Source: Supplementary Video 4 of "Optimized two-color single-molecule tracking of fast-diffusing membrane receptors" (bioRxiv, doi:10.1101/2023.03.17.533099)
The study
The authors examine how each part of a TIRF microscopy set-up (cover glass, immersion oil, medium, cells, dyes) affects signal, background and bleaching when single membrane receptors labelled with small organic dyes are tracked in two colours.

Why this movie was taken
It is a raw example of simultaneous two-colour imaging on a custom cover glass made of N-PK51; a companion movie uses standard D263M glass, shown with the same grayscale. Living human neuroblastoma SK-N-BE(2) cells carry S6-tagged p75NTR receptors, labelled with a mixture of two dyes, one dye per receptor. Left half: Atto 488 channel. Right half: Atto 565 channel, same field. Both are shown in gray. TIRF lights only about the lowest 100 nm, so the basal membrane is seen. No cell mask or tracks are drawn; dye stuck to the glass can also appear as spots. Methods: 40 ms exposure, 56 ms per frame, 250-frame series (about 14 s); 0.16 µm per pixel, so the image is about 51 µm wide. The caption gives a 5 µm scale bar.

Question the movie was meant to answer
How well can single moving receptors be seen and followed in each of the two channels on this glass?

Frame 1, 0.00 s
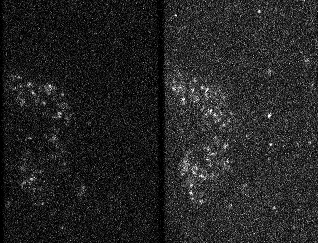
The cell is presenting p75NTR, a neurotrophin receptor that crosses the plasma membrane once, on the surface pressed against the glass. In neurons p75NTR binds neurotrophins and proneurotrophins and, with different partners, signals for survival, growth or death. Partners meet by lateral diffusion, so a receptor's mobility bears on how it finds them. The S6 tag is a 12-residue peptide to which a phosphopantetheinyl transferase couples a coenzyme A-linked probe covalently [PMC4245215]; each labelled receptor here carries either Atto 488 or Atto 565, so the two channels sample different molecules of one population. The movie will test whether both can be followed before they bleach.

At the start, receptors of both colours occupy the same basal footprint, roughly 20 µm long and cut off by the field edge, as expected for one shared membrane. They are sparser midway along it, perhaps where the membrane arches out of the evanescent field or where two lobes or cells meet. Many spots are blurred or crowded; p75NTR in this cell line is reported to move almost freely at about 0.5–1 µm²/s [PMC11082114], and even at the slow end a receptor would move some 0.3 µm during one exposure, so motion may contribute. Isolated, compact Atto 565 spots beyond the footprint lack obvious Atto 488 counterparts and are probably dye stuck to glass. One frame cannot show which molecules move.

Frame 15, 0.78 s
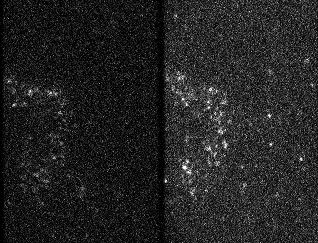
P75NTR is diffusing in the basal membrane: in both channels the spots inside the footprint rearrange from one sampled moment to the next, while the footprint stays put. Two compact Atto 565 spots beyond the cell hold their positions throughout, which supports their being dye stuck to glass and rules out stage drift as the source of the rearrangement. Another bright Atto 565 spot appears at the field edge within 0.11 s and then stays, probably dye that has just adsorbed.

At about 0.5 µm²/s, a receptor would travel roughly 1.2 µm in 0.78 s, similar to the spacing between neighbours, so individual identities cannot be matched across this interval. A few sites in the lower lobe are repeatedly bright, suggesting transient confinement or successive visitors.

Receptors now also line the outer margin of the sparse middle, making continuous membrane with a raised interior more likely than two separate cells. Atto 488 looks fainter in the lower lobe, but bleaching is not yet distinguishable from receptor exchange.

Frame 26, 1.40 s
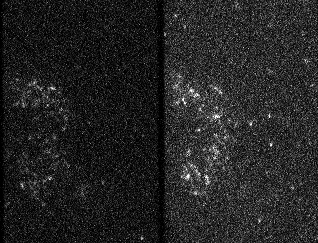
P75NTR keeps diffusing within a stationary basal membrane, and receptors of both dyes again populate the outer margin of the sparse middle, which supports one continuous membrane. In the lower lobe, the brightest Atto 565 signal shifts over roughly 1–2 µm instead of holding one point, which favours successive visitors or crowding over confinement at a single site.

Atto 488 receptors remain visible in both lobes, with distinct spots in the lower one at 1.40 s, so its earlier dimming does not demonstrate bleaching.

An Atto 565 spot appearing beyond the margin by 0.90 s stays put through 1.40 s: probably dye on glass, though a receptor held on a thin, unseen process is possible. One of the two long-lived off-cell spots fades from about 1.01 s and returns in place by 1.18 s, probably dye blinking. The field-edge spot I said stayed is gone by 1.01 s, through bleaching, a dark state or desorption.

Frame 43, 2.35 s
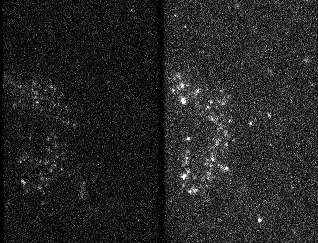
P75NTR continues to explore the same stationary contact area, but receptors of both colours increasingly trace the lower lobe as two bands around an emptier core. From 1.90 to 2.35 s the core carries about half or less of the bands' signal in both dyes, so it is possibly membrane lifted beyond the evanescent field, which would hide receptors without excluding them; a chance thinning of few receptors could also do this.

Along the lobe's inner band, an Atto 565 spot appears at nearly the same place at 2.02 and 2.18 s, then about 1 µm away at 2.35 s. It could be one receptor slowing and then moving on, or successive visitors; crowding prevents a decision.

Atto 488 receptors in the upper lobe look dimmer than at 1.40 s, by about 10%, consistent with early bleaching, although receptor exchange and noise remain possible. Off the cell, fixed Atto 565 spots fade and recover in place, supporting blinking of dye on glass, and a new, very bright one has stayed since about 1.4 s, probably dye that landed. A diffuse Atto 488 patch beside the lower lobe also stays put, and weaker Atto 565 signal marks the same place, so it may be a thin cell process or adherent material that took up both dyes.

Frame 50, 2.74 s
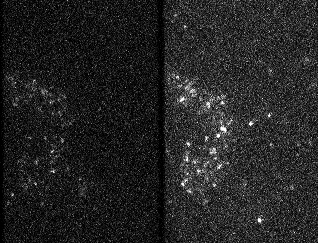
Most p75NTR keeps diffusing, but at least two sites now look transiently immobilised. Where the outer margin bridges the two lobes, a bright Atto 565 spot is evident by 2.46 s and stays within about 0.2 µm through 2.74 s; another in the upper lobe holds to within roughly 0.3 µm from 2.35 s. At 0.5 µm²/s, a free receptor would typically move 0.75–0.9 µm over these times. Standing still also makes a spot brighter, because its photons pile up in one place.

These receptors may be held by a cytoskeletal corral, a clathrin-coated pit or a small cluster. Dye on the glass beneath the cell could look the same, and no clear Atto 488 partner marks the margin site to support a cluster.

Atto 565 receptors now also appear within the lower lobe's core, so it is less excluded from the evanescent field than I suggested; its emptiness may partly reflect chance. Atto 488 shows no clear further dimming.

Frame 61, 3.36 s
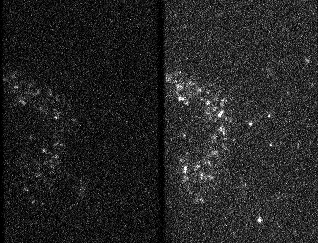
P75NTR is showing a mix of mobilities: most receptors of both dyes keep reshuffling along the unchanged basal membrane, while the two slow Atto 565 sites persist. The upper-lobe site still holds within roughly 0.3 µm at 3.36 s, about 1 s after it was first picked out, when free diffusion at 0.5 µm²/s would typically carry a receptor 1.4 µm. That favours confinement, perhaps in a clathrin-coated pit or small cluster, although dye beneath the cell could look the same. Atto 488 spots lie near it at 2.97, 3.02 and 3.36 s, but crowding and unknown channel registration prevent calling this co-clustering.

The margin site dims after 3.02 s but keeps signal in place; a second spot about 1.2 µm away also recurs through 3.25 s. Part-time occupation or blinking could explain both.

Off the cell, one fixed Atto 565 spot vanishes at 3.14 s and returns, while another shows only at 3.14 and 3.25 s, probably blinking or brief adsorption. Neither channel shows clear net bleaching.

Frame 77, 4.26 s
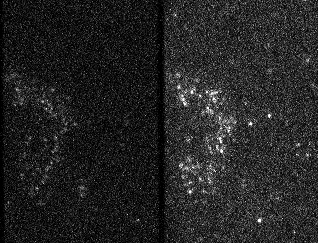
Some p75NTR stays confined while its neighbours keep exchanging. The upper-lobe Atto 565 site still holds signal within about 0.5 µm at 4.26 s, nearly 2 s after it was first picked out, whereas free diffusion at 0.5 µm²/s would typically carry a receptor almost 2 µm. It often looks elongated or multi-spot, so it is probably a small zone holding or exchanging several receptors rather than one stuck molecule. The margin site no longer stands out, which fits a transient dwell there.

At the lower lobe's tip, an Atto 565 spot appears at 3.53, 3.64 and 3.81 s, weakens by 3.98 s, is lost at 4.09 s, then returns in place at 4.26 s. A blinking immobile dye, on a receptor or on glass, explains this more simply than repeated visits.

Receptors of both dyes fill the lower lobe's core about as densely as its bands from 3.4 to 4.2 s. At 4.26 s Atto 488 is thinner in the core, but Atto 565 is not, so a passing gap in a small number of receptors explains it better than raised membrane. Within that lobe one Atto 488 spot has recurred within about 0.3 µm since about 3.1 s, a held receptor or dye on the glass. Both dyes still outline the cell, so bleaching has not yet ended tracking.

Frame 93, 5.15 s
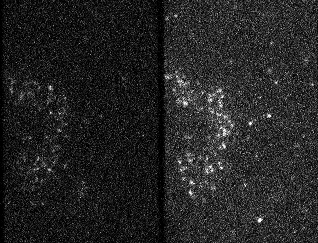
P75NTR appears to collect briefly at the slow upper-lobe site. Atto 565 signal there builds by 4.54 s into a compact patch larger and brighter than most neighbours, peaks at 4.70–4.87 s, then thins by 5.15 s, with its centre staying within about 0.5 µm from 4.54 to 4.98 s. Free receptors at 0.5 µm²/s would typically spread about 0.9 µm in that time. Several receptors gathering in a confinement zone or small cluster, then dispersing, fits best; a forming clathrin-coated pit or chance crowding remains possible. Atto 488 shows no equally bright patch.

Farther along the upper lobe, Atto 565 receptors form a diagonal row at 4.42 and 4.54 s that is gone by 4.70 s, perhaps receptors lining a membrane ridge or a chance alignment; at 2–3 µm, it is too long for blur of one molecule.

The two bands recur in the lower lobe, but by 5.15 s Atto 488 receptors lie within its core, so any lift there is partial or changing. The tip spot is again in place at 5.15 s, supporting immobile, blinking dye.

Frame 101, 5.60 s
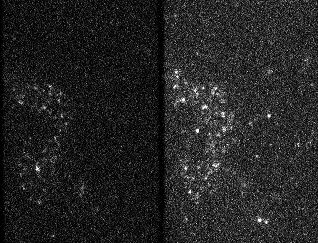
P75NTR keeps exchanging through an unchanged basal contact, with one place along the outer margin standing out. Where the margin joins the two lobes, an Atto 565 spot stays within about 0.2 µm from 5.15 to 5.60 s, though free diffusion at 0.5 µm²/s would typically carry a receptor about 0.95 µm. It sits, to within about 0.2 µm, at the margin site that was bright near 2.5–3.0 s and then dark. Return to exactly one point fits an anchoring site reoccupied, or one immobile dye that blinks, better than successive free visitors.

In the sparse middle, a compact Atto 565 spot appears by 5.60 s, one frame after being absent and roughly 4 µm from the nearest bright receptors. Lateral diffusion could not bring it that far in 56 ms, so dye adsorbing or leaving a dark state is likelier, or a receptor entering the evanescent field from raised membrane.

Atto 488 brightens sharply in the lower lobe, from 5.43 s to a peak at 5.60 s, at the point where a held Atto 488 spot has recurred since about 3.1 s. A second receptor overlapping that spot probably explains the flare. No obvious equally bright Atto 565 partner accompanies it. Both dyes still trace the cell.

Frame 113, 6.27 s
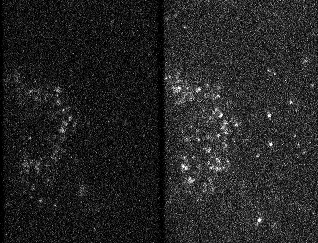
P75NTR keeps diffusing, but a few places along the footprint hold signal longer than free motion predicts. Where the outer margin joins the lobes, the Atto 565 spot stays within about 0.2 µm from 5.60 to 6.10 s and then weakens, and along the lower lobe's inner band another holds within about 0.3 µm through 6.27 s. At 0.5 µm²/s a receptor would typically travel 1.1–1.2 µm, so both are strong cases for an anchored receptor or immobile dye beneath the cell.

The compact Atto 565 spot in the sparse middle holds its position through 5.99 s and drops to a faint trace by 6.05 s. That makes immobile dye on glass likelier than a mobile receptor entering from raised membrane; its abrupt dimming fits one dye bleaching, blinking or detaching.

The bright Atto 488 spot in the lower lobe dims by 5.66 s but stays at the same point, within about 0.3 µm, through 6.27 s. The flare was therefore brief, while the spot beneath it is held. By 6.27 s Atto 488 and Atto 565 receptors both line the outer margin, where Atto 488 signal is at its strongest so far, and both colours remain usable without clear net bleaching.

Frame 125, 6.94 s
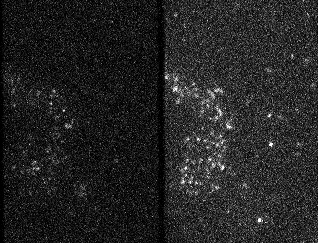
P75NTR appears to pause at the outer margin and then move on. Where the margin bulges outward between the lobes, an Atto 565 spot stays within about 0.3 µm from 6.27 to 6.61 s, then shifts about 1.4 µm inward by 6.94 s, in steps of roughly 0.3–0.6 µm per 0.11 s. Steps near 0.5 µm are what free diffusion at 0.5 µm²/s would give, so the simplest reading is one receptor released from a brief hold, perhaps by the cortical cytoskeleton. A handover between receptors remains possible.

Just inside the bulge an Atto 488 spot holds within about 0.2 µm from 6.27 to 6.83 s, brightest near 6.6 s. When the channels are aligned on the cell outline, the Atto 565 receptor starts about 1.5 µm from it and by 6.94 s lies about 0.2 µm from Atto 488 signal at this site. This is a close approach of two receptors, not evidence of binding. The neighbouring margin site that was held until 6.10 s loses its Atto 565 signal after 6.55 s.

In the sparse middle, an Atto 565 spot recurs within about 0.2 µm, at the place that went faint at 6.05 s, probably immobile, blinking dye. In the lower lobe Atto 488 now averages brighter in the core than in the bands, and by 6.94 s Atto 565 receptors are scattered there too, so the core is no lasting barrier.

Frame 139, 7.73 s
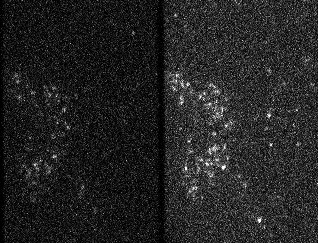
P75NTR is still mostly free to diffuse, but just inside the outer-margin bulge signal of both dyes stays together. Atto 565 keeps within roughly 0.7 µm from 6.94 to 7.73 s, compact at first and weaker later, while Atto 488 recurs beside it. With the channels aligned on the cell outline, their spots lie within about 0.1–0.4 µm of each other in every frame from 6.94 to 7.39 s, then about 0.5–0.6 µm apart through 7.73 s. At 0.5 µm²/s a free receptor would typically move about 1.25 µm over the whole interval. A patch that slows or repeatedly captures receptors fits better than one stuck dye, though a margin fold stacking membrane in the evanescent field would also fit. An encounter between two receptors is possible, but shared confinement alone would bring them this close, so it does not show that receptors bind each other.

At the lower lobe's tip, Atto 565 recurs within about 0.5 µm from 7.06 s, becomes brightest at 7.62 s, then weakens. A brief gathering of receptors is likely, overlapping the immobile dye inferred there earlier.

A fixed off-cell Atto 488 spot, evident by 7.62 s, is probably adsorbed dye. Receptors of both colours remain visible halfway through the series.

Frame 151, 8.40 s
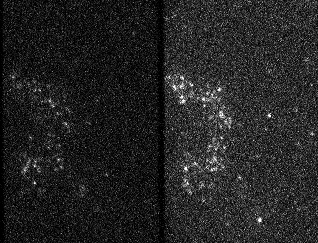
Most p75NTR keeps reshuffling, but two Atto 565 spots in the lower lobe are essentially motionless. One on the inner band recurs within about 0.15 µm at every sampled moment from 7.73 to 8.40 s; another at the outer edge does so through 8.29 s, fluctuating in brightness, and is indistinct by 8.40 s. At 0.5 µm²/s a free receptor would typically move about 1.15 µm in 0.67 s. Such tight positions suggest dye on the glass beneath the cell or firmly anchored receptors; Atto 488 signal near the inner spot does not settle which.

The outer margin behaves more loosely. Two Atto 565 sites about 2 µm apart stand out from 7.95 s, the inner one brightest at 8.06–8.29 s, but each wanders up to roughly 0.8 µm. For the inner site over this short time, that barely differs from free diffusion, so transient crowding or slowing is likelier than firm capture. Both dyes still outline the cell.

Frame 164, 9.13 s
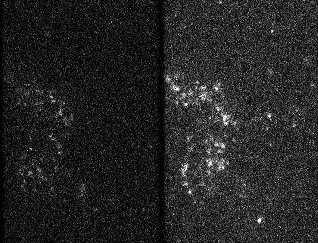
P75NTR appears to gather briefly in the lower lobe's outer band. Atto 565 signal there brightens from 8.62 to 8.90 s while its centre shifts less than about 0.3 µm, then breaks into separate spots by 9.13 s. A free receptor at 0.5 µm²/s would typically move 0.75 µm during the build-up, so temporary confinement of several receptors fits, though chance crowding cannot be excluded. No equally bright Atto 488 patch accompanies it.

In the upper lobe, an Atto 565 site near the field edge stays within about 0.4 µm from 8.51 to 9.13 s, against an expected 1.1 µm, suggesting another slow zone. Farther along, receptors briefly align diagonally over about 2.5 µm at 8.90 s. The similar row seen earlier makes a membrane ridge somewhat likelier.

The lower lobe's tip spot keeps its position to about 0.1 µm, as immobile dye should. The inner-band site persists but often looks elongated, so mobile receptors probably overlap it. In the same lobe an Atto 488 spot also stays within about 0.3 µm, so the held population is not confined to Atto 565. Atto 488 signal in the upper lobe is as strong at 9.13 s as at 8.40 s, so no bleaching is evident there.

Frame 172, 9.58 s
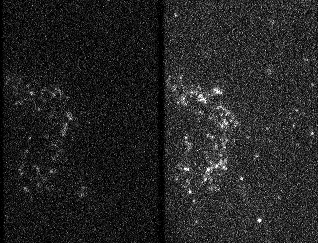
P75NTR disperses at one place while staying held at another. At the outer margin between the lobes, a compact Atto 565 patch seen through 9.30 s loosens into several spots spread over 2–3 µm by 9.52–9.58 s. At 0.5 µm²/s, receptors would typically move about 0.75 µm in 0.28 s, so a short gathering relaxing by diffusion is enough to explain this.

At the upper lobe's far end, by contrast, Atto 565 signal stays within about 0.3 µm from 9.30 to 9.58 s, which suggests a pause or small confinement zone, though successive visitors could also fit. The lower lobe's inner-band site still holds to about 0.4 µm, nearly 2 s after it was picked out, so it is anchored receptor or dye on glass.

Atto 488 receptors line the outer margin for about 3 µm at 9.58 s and remain distinct in the upper lobe, where their signal has not fallen. Off the cell, the fixed Atto 565 spot that had stayed on since the start vanishes within 56 ms and does not return in this interval, as a single dye bleaching or detaching would.

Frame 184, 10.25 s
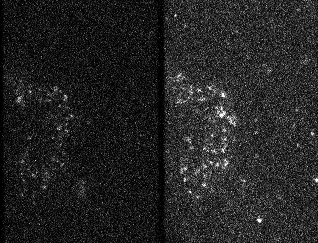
P75NTR appears to run along a narrow strip where the cell's outer margin meets the glass. The Atto 488 line there extends to about 5 µm by 9.69 s, then breaks into separate spots by 9.80 s. A freely diffusing receptor blurs by only about 0.3 µm per exposure, so several receptors must share the line. Atto 565 forms a shorter row, about 2 µm, farther along the same margin at 10.14 s. Probably the lifted interior leaves a thin, close-contact rim there, though chance alignment remains possible.

At the upper lobe's far end, Atto 565 stays within about 0.5 µm from 9.91 to 10.14 s, then disappears. The bright spot about 2 µm away at 10.25 s is probably another receptor, since free diffusion at 0.5 µm²/s would typically give 0.5 µm in that step. Atto 565 also brightens at the margin bulge, but so briefly that crowding suffices.

The lower lobe's tip spot has not shifted, supporting immobile dye. Both colours remain trackable.

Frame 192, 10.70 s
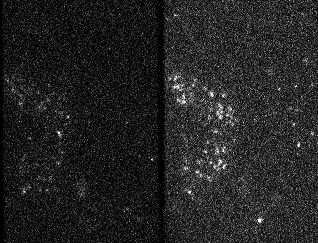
P75NTR remains concentrated just inside the margin's bulge, where the upper lobe runs into the outer margin. Atto 565 signal there keeps its centre within about 0.3 µm from 10.25 to 10.58 s, then breaks into several spots by 10.70 s. Free diffusion at 0.5 µm²/s would typically carry a receptor about 0.8 µm in that time, so brief confinement of a few receptors, or repeated capture, now fits better than the momentary crowding I suggested. Meanwhile, a diagonal row running outward from this site fades by 10.53 s, so neighbouring receptors disperse sooner.

Farther along the margin toward the lower lobe, Atto 488 recurs within about 0.4 µm from 10.30 s and becomes compact and bright at 10.64–10.70 s, as a slowed receptor would. No equally bright Atto 565 partner accompanies it, so this is no evidence of co-clustering. At the lower lobe's inner edge another Atto 488 spot reappears by 10.53 s where one sat still before 10.14 s, probably an immobile dye recovering from a dark state.

Off the cell, one Atto 565 spot appears within 56 ms at 10.53 s and stays put, probably dye adsorbing to the glass or recovering from a dark state. Both receptor colours remain visible.

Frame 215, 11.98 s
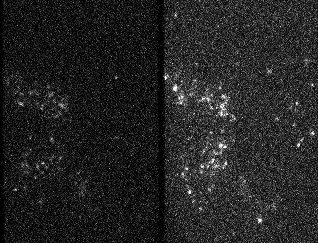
P75NTR keeps returning to, or stays held in, two Atto 565 zones that outlast their neighbours' reshuffling. Where the upper lobe runs into the outer margin, signal changes shape from moment to moment but its centre stays within about 0.7 µm for most of the 1.28 s; in the upper lobe another patch does much the same, turning compact at 11.76 s. A free receptor at 0.5 µm²/s would typically travel 1.6 µm. The break-up at 10.70 s was therefore only a rearrangement; leaky confinement, repeated capture or folded membrane would fit.

The lower lobe's inner-band site differs: it holds to about 0.1 µm, as dye on glass or an anchored receptor would. At that lobe's inner edge an Atto 488 spot also holds, within about 0.5 µm, to 11.70 s.

The bright Atto 488 spot on the margin is gone by 10.92 s, so its slowing was brief or its dye went dark. Another recurs just inside the margin within about 0.5 µm from 11.31 s. By 11.98 s few receptors of either dye occupy the margin between the lobes: signal on the rim falls to under half its level near 9.7 s in both dyes, most steeply in Atto 488. Both dyes falling fits the rim lifting slightly from the glass or simply emptying by exchange.

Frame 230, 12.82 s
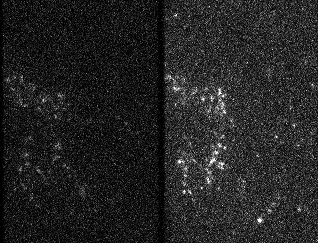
P75NTR keeps mixing through most of the basal membrane, while one Atto 565 site midway along the upper lobe becomes a clear exception. It stays within about 0.2 µm at every sampled moment from 12.10 to 12.82 s, when a free receptor at 0.5 µm²/s would typically travel 1.2 µm. An anchored receptor or dye on the glass beneath the cell fits better than a leaky corral.

At the outermost point of the margin, Atto 565 signal holds within about 0.5 µm, turns compact at 12.54 s and is faint by 12.82 s, so occupancy there is again temporary. Along the rim between the lobes Atto 488 receptors remain almost absent and Atto 565 receptors sparse.

In the lower lobe, Atto 565 shows two bands around an emptier core at 12.82 s, but Atto 488 is about as bright in the core as in the bands. Membrane lifted off the glass would dim both dyes, so the bands more likely reflect where Atto 565 receptors happen to linger. Atto 488 recurs within about 0.5 µm at the outer band's upper end from 12.54 s, where Atto 565 also lies; shared close-contact membrane explains this without receptor pairing.

Off the cell, one fixed Atto 565 spot is gone by 12.26 s as another appears almost 3 µm away, probably independent dye loss and adsorption or blinking.

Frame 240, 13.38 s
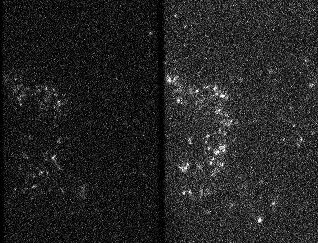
P75NTR is occupying the outer margin again while some sites inside the lobes stay held. By 13.10 s Atto 565 receptors form a nearly continuous line along the rim joining the lobes, sparse at 12.82 s, and they break into separate spots by 13.38 s. Receptors diffusing in from both lobes could fill it, so the rim is accessible membrane. Atto 488 remains thin there, which speaks against the rim simply settling back onto the glass; a small-number fluctuation may be enough.

The midway upper-lobe site keeps to about 0.2 µm through 13.22 s, then drops to a faint trace 56 ms later. Such abrupt loss after more than 1 s supports one immobile dye, on an anchored receptor or the glass, that bleached, blinked or detached.

At the outer edge of the lower lobe, an Atto 565 site stays within about 0.4 µm throughout, against an expected 1.1 µm, suggesting confinement. The inner-band spot still holds its point to about 0.3 µm, while brighter signal comes and goes within about 1 µm beside it, so mobile receptors pass an immobile dye or anchored receptor. Both dyes still outline the cell near the series' end.

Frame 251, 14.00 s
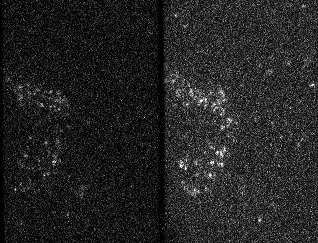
P75NTR is still exchanging across an unchanged basal contact as the series ends. Receptors of both dyes fill the upper lobe as one oblique band about 9 µm long at 14.00 s. The Atto 565 band thickens from 13.78 s as the bright patch at the lobe's far end becomes diffuse. Agreement between separately labelled molecules points to shared close-contact membrane, without implying pairing.

Held sites persist. At the margin's outermost point, Atto 565 stays within about 0.5 µm from 13.50 s, and the inner-band spot does so throughout, against an expected 1.1 µm for free diffusion at 0.5 µm²/s. The rim below the outermost point thins again, so occupancy there is brief.

Off the cell, a fixed Atto 565 spot dims in place by 13.89 s, probably dye bleaching or blinking, or one of several dyes going dark. Both dyes still outline the cell. Averaged over the footprint, Atto 488 signal ends about 15% below its starting level, which modest bleaching or receptor exchange could give, while Atto 565 shows no net loss. Calling them "trackable" was too strong for every spot: neighbours lie only about 1.1 µm apart, so crowding leaves many identities unresolved.

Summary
P75NTR, a single-pass neurotrophin receptor, finds its partners by diffusing in the plasma membrane, so mobility bears on its signalling. Atto 488 and Atto 565 mark different molecules of this population on the basal membrane. From 0.00 to 14.00 s the contact area stayed put, with two lobes joined by an outer margin, while receptors of both dyes rearranged within it. Fixed off-cell spots ruled out stage drift as the cause.

Some signal moved less than free diffusion predicts, taking 0.5 µm²/s, the low end of the 0.5–1 µm²/s reported for this receptor in these cells [PMC11082114]. A patch in the upper lobe built up by 4.54 s, peaked at 4.70–4.93 s and thinned by 5.15 s. Tighter sites held to about 0.2–0.3 µm, as an anchored receptor or dye on glass would: Atto 565 at one margin point at 2.46–3.02 and again at 4.93–6.10 s, Atto 565 on the lower lobe's inner band from about 5.5 s to the end, Atto 488 in the lower lobe from about 3.1 to 9.7 s. The rim joining the lobes nearly emptied of both dyes by 12 s; Atto 565 refilled it by 13.10 s, Atto 488 did not.

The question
Largely answered for seeing, partly for following. With one detection threshold set by each channel's noise, about 33 Atto 488 and 35 Atto 565 spots per frame are found in the footprint, with similar contrast (median peak about 7 times the noise in both). Atto 565 looks brighter but over a brighter, grainier background. Footprint signal falls about 15% in Atto 488 and not at all in Atto 565 over 14 s. I cannot rank the dyes by photons.

The authors' tracking movies reconstruct trajectories in both channels, and one Atto 565 receptor can be followed from 6.27 to 6.94 s, but neighbours typically lie 1.1 µm apart, so many identities stay ambiguous. In the D263M movie, which the caption gives the same grayscale, Atto 488 spots have the same height over a background nearly twice as high (about 39 against 22 gray levels). That fits a benefit of N-PK51 for Atto 488. Atto 565 shows no such gain: its background is higher here (46 against 34). This compares one movie of each glass with different cells; I did not measure localisation precision or track length.

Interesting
1. The sparse middle keeps faint signal, roughly a quarter to a third of the footprint's, as membrane raised partly out of the evanescent field might. The lower lobe's emptier core is different: both dyes thin there at 1.90–2.35 s, but from 5.2 to 9.0 s Atto 488 is brighter in the core than in the bands while Atto 565 is dimmer, so lasting lift is unlikely. Low to moderate confidence. Test: a membrane dye with variable-angle TIRF.

2. The site where the upper lobe meets the margin and an upper-lobe patch repeatedly hold signal. These could be cytoskeletal corrals, clathrin-coated pits, small clusters or small close-contact patches. Low to moderate confidence, since folds, crowding or dye on the glass could mimic them. Test: map dwell times at lower labelling density, with a clathrin marker, actin disruption and an unrelated membrane protein as control.

3. From 6.94 to 7.39 s one Atto 565 and one Atto 488 spot stay within about 0.4 µm of each other near the margin, after the Atto 565 receptor moved in from 1.5 µm away. Over the movie 16% of Atto 565 spots have an Atto 488 spot within 0.32 µm, against 11–13% when the channels are compared 0.3–4.5 s apart, a small excess that bleed-through could cause. Low confidence in any association. Test: single-dye bleed-through controls and a known p75NTR dimer.

4. Atto 565 signal in the cell does not fall while two off-cell spots are lost after 7.8 and 9.58 s. Fresh receptors may diffuse in from unlit membrane. Low confidence, because another off-cell spot lasts from 1.4 s to the end. Test: photobleach the basal membrane and time recovery, with fixed cells as control.

